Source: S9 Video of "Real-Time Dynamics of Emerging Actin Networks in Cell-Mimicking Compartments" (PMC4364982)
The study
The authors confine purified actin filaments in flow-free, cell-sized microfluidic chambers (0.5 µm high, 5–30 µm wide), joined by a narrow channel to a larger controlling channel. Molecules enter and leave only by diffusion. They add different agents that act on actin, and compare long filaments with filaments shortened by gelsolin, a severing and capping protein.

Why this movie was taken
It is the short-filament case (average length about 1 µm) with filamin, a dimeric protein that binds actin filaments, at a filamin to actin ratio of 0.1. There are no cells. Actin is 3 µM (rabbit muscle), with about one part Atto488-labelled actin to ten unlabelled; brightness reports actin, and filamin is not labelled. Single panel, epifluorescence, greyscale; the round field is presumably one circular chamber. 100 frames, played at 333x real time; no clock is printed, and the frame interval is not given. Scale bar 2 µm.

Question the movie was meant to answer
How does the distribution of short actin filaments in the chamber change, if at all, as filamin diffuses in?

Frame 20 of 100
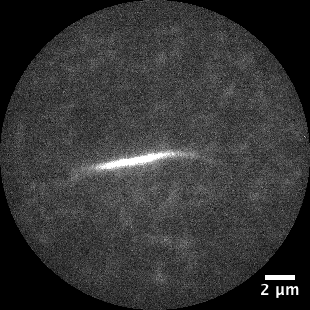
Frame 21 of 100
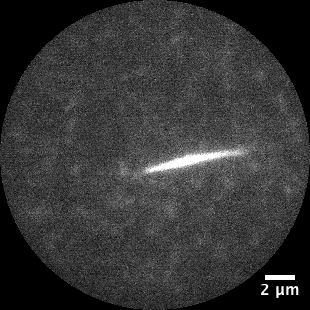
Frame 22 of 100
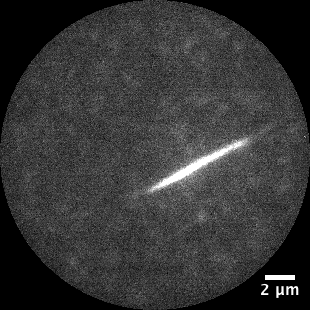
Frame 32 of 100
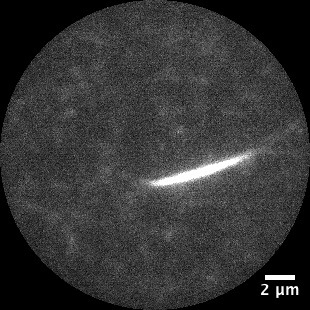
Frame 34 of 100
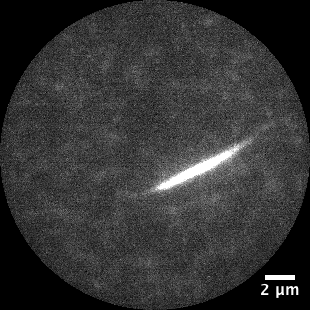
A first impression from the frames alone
Filamin-linked short rods thicken into a smooth, pointed spindle instead of a ragged bundle or a network. The frames show a thin bundle becoming a smooth spindle that tapers at both ends: slender at frame 20, plump by frames 63-100. Staggered 1 µm rods frozen where they landed should leave frayed, uneven flanks. A smooth lens shape suggests rods can slide and rearrange, as in a liquid-crystal-like droplet (tactoid). In other work, crosslinked short actin forms such tactoids; fluidity here is inferred. Saturation and glow may exaggerate the smoothness and width.

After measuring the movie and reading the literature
Short actin rods gather into a tapered spindle
In the one movie of its growth, a bundle of short actin filaments linked by filamin gains roughly four times more brightness with little change in length and tapers at both ends; much of its apparent fattening comes from overexposure, and its smoothness does not show that it is liquid.

Whether this spindle is fluid cannot be tested here: there is no bleaching, no clear merger, no unclipped image, no polarised light. What follows is shape and growth, in one growth movie.

Short actin filaments exposed to filamin gather into one object pointed at both ends (1 of 1 growing bundle). The taper is real: brightness already falls off towards both ends in frame 14, when only 43 pixels are clipped, and from frame 20 the outline fits a lens better than a rod.

The plumping is largely an exposure effect. By frame 100, 910 pixels are clipped. Brightening the early cross-section and clipping it gives most of the later width; the additional true width required is anywhere from 0 to 0.7 µm by kernel. All the actin initially in the chamber would make about 155 filaments at mid-length, too few for 0.9 µm unless loosely packed. Brightness, taken as mass, rises roughly fourfold, while half-maximum length goes from 4.8 to 5.4 µm. Length above a fixed high threshold does rise, from 2.9 to 6.5 µm, as expected when a tapered object brightens.

In S12, also filamin and short rods, 1 of 3 bright objects is a smooth lens. Long filaments make a curved network, magnesium long thin bundles. PEG gives lenses too, in 2 of 3 large clusters of S11, and a forked third. So a smooth lens is not special to filamin, and coarse fraying would have been visible.

Smoothness does not separate fluid from frozen: simulated rods that never slide are as smooth (0.036-0.062 µm) as the movie (0.042). Length is mixed evidence: two frozen rules lengthen too much; a third matches overall length but not half-maximum length. The S12 lens becomes longer and thinner in washout, but loses area, mostly early, with rising background.

The source paper shows this experiment in Fig 3c and calls the products straight bundles; its 'spindle-like' structure is a different PEG network. The nearest paper I opened says crosslinked actin tactoids are established, citing Weirich et al. 2017, which I could not open. The form is known; width is exaggerated, and fluidity is undetermined.

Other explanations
1) Clipping and blur alone, constant true width: explains most apparent widening, not the taper present in frame 14. About 10% as the whole account. Budget: 3 µM gives about 820 µm of filament in the chamber; if all were in the bundle, about 155 filaments at mid-length, 0.16-0.46 µm wide at assumed spacings of 12-35 nm (no supply from the channel assumed). An overall width of 0.9 µm is then too large, unless packing is looser.
2) Frozen, staggered bundle without sliding: about 45%. For: fraying of small size would be hidden by blur; simulated smoothness matches. Against: rules differ on length, and the mass-proportional rule misses the half-maximum length.
3) Focus change or out-of-plane rotation: under 5%; chamber is 0.5 µm high and the object stays sharp.
4) Growth mainly by merging of bundles: about 10%; faint tails at the ends, no clear large merger in frames 10-25, not excluded between frames (about 33 s apart, estimated from Fig 3c times).

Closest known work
Nearest opened: PMC11322001, peptide-DNA bundles that are spindle-like tactoids with 'remarkable similarity to reconstituted actin and microtubule bundles', and which states that crosslinked F-actin tactoids exist, citing Weirich et al. Same: spindle form by crosslinking filaments. Differs: synthetic peptide filaments, DNA linkers. Nearest overall: PMC5338483 (Weirich et al. 2017 PNAS, 'Liquid behavior of cross-linked actin bundles'), attempted, not in the open collection, NOT read; from memory and unverified, short actin with filamin forms tactoids that coalesce. PMC4995677 and PMC7591495 (search abstracts only): spindle nematic droplets of virus rods or amyloid. Left as new: only growth at little-changed length in flow-free confinement, in one movie.

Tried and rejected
Pure-amplification test in three versions: result depends on kernel and row alignment, so true width left unsettled. Mg bundle as blur kernel fitted badly (rms 13-49) and was dropped. The widening fit also behaves poorly as a control: extra width for the broad S12 lens ranges from 0.07 to 1.33 µm by kernel. Solidity fails as a fraying measure: the visibly forked PEG cluster scores 0.88-0.90, S9 0.88-0.90. Smoothness as evidence of liquidity rejected by simulation. Background fall (left-half median 63 to 56) not converted to mass, camera offset unknown.

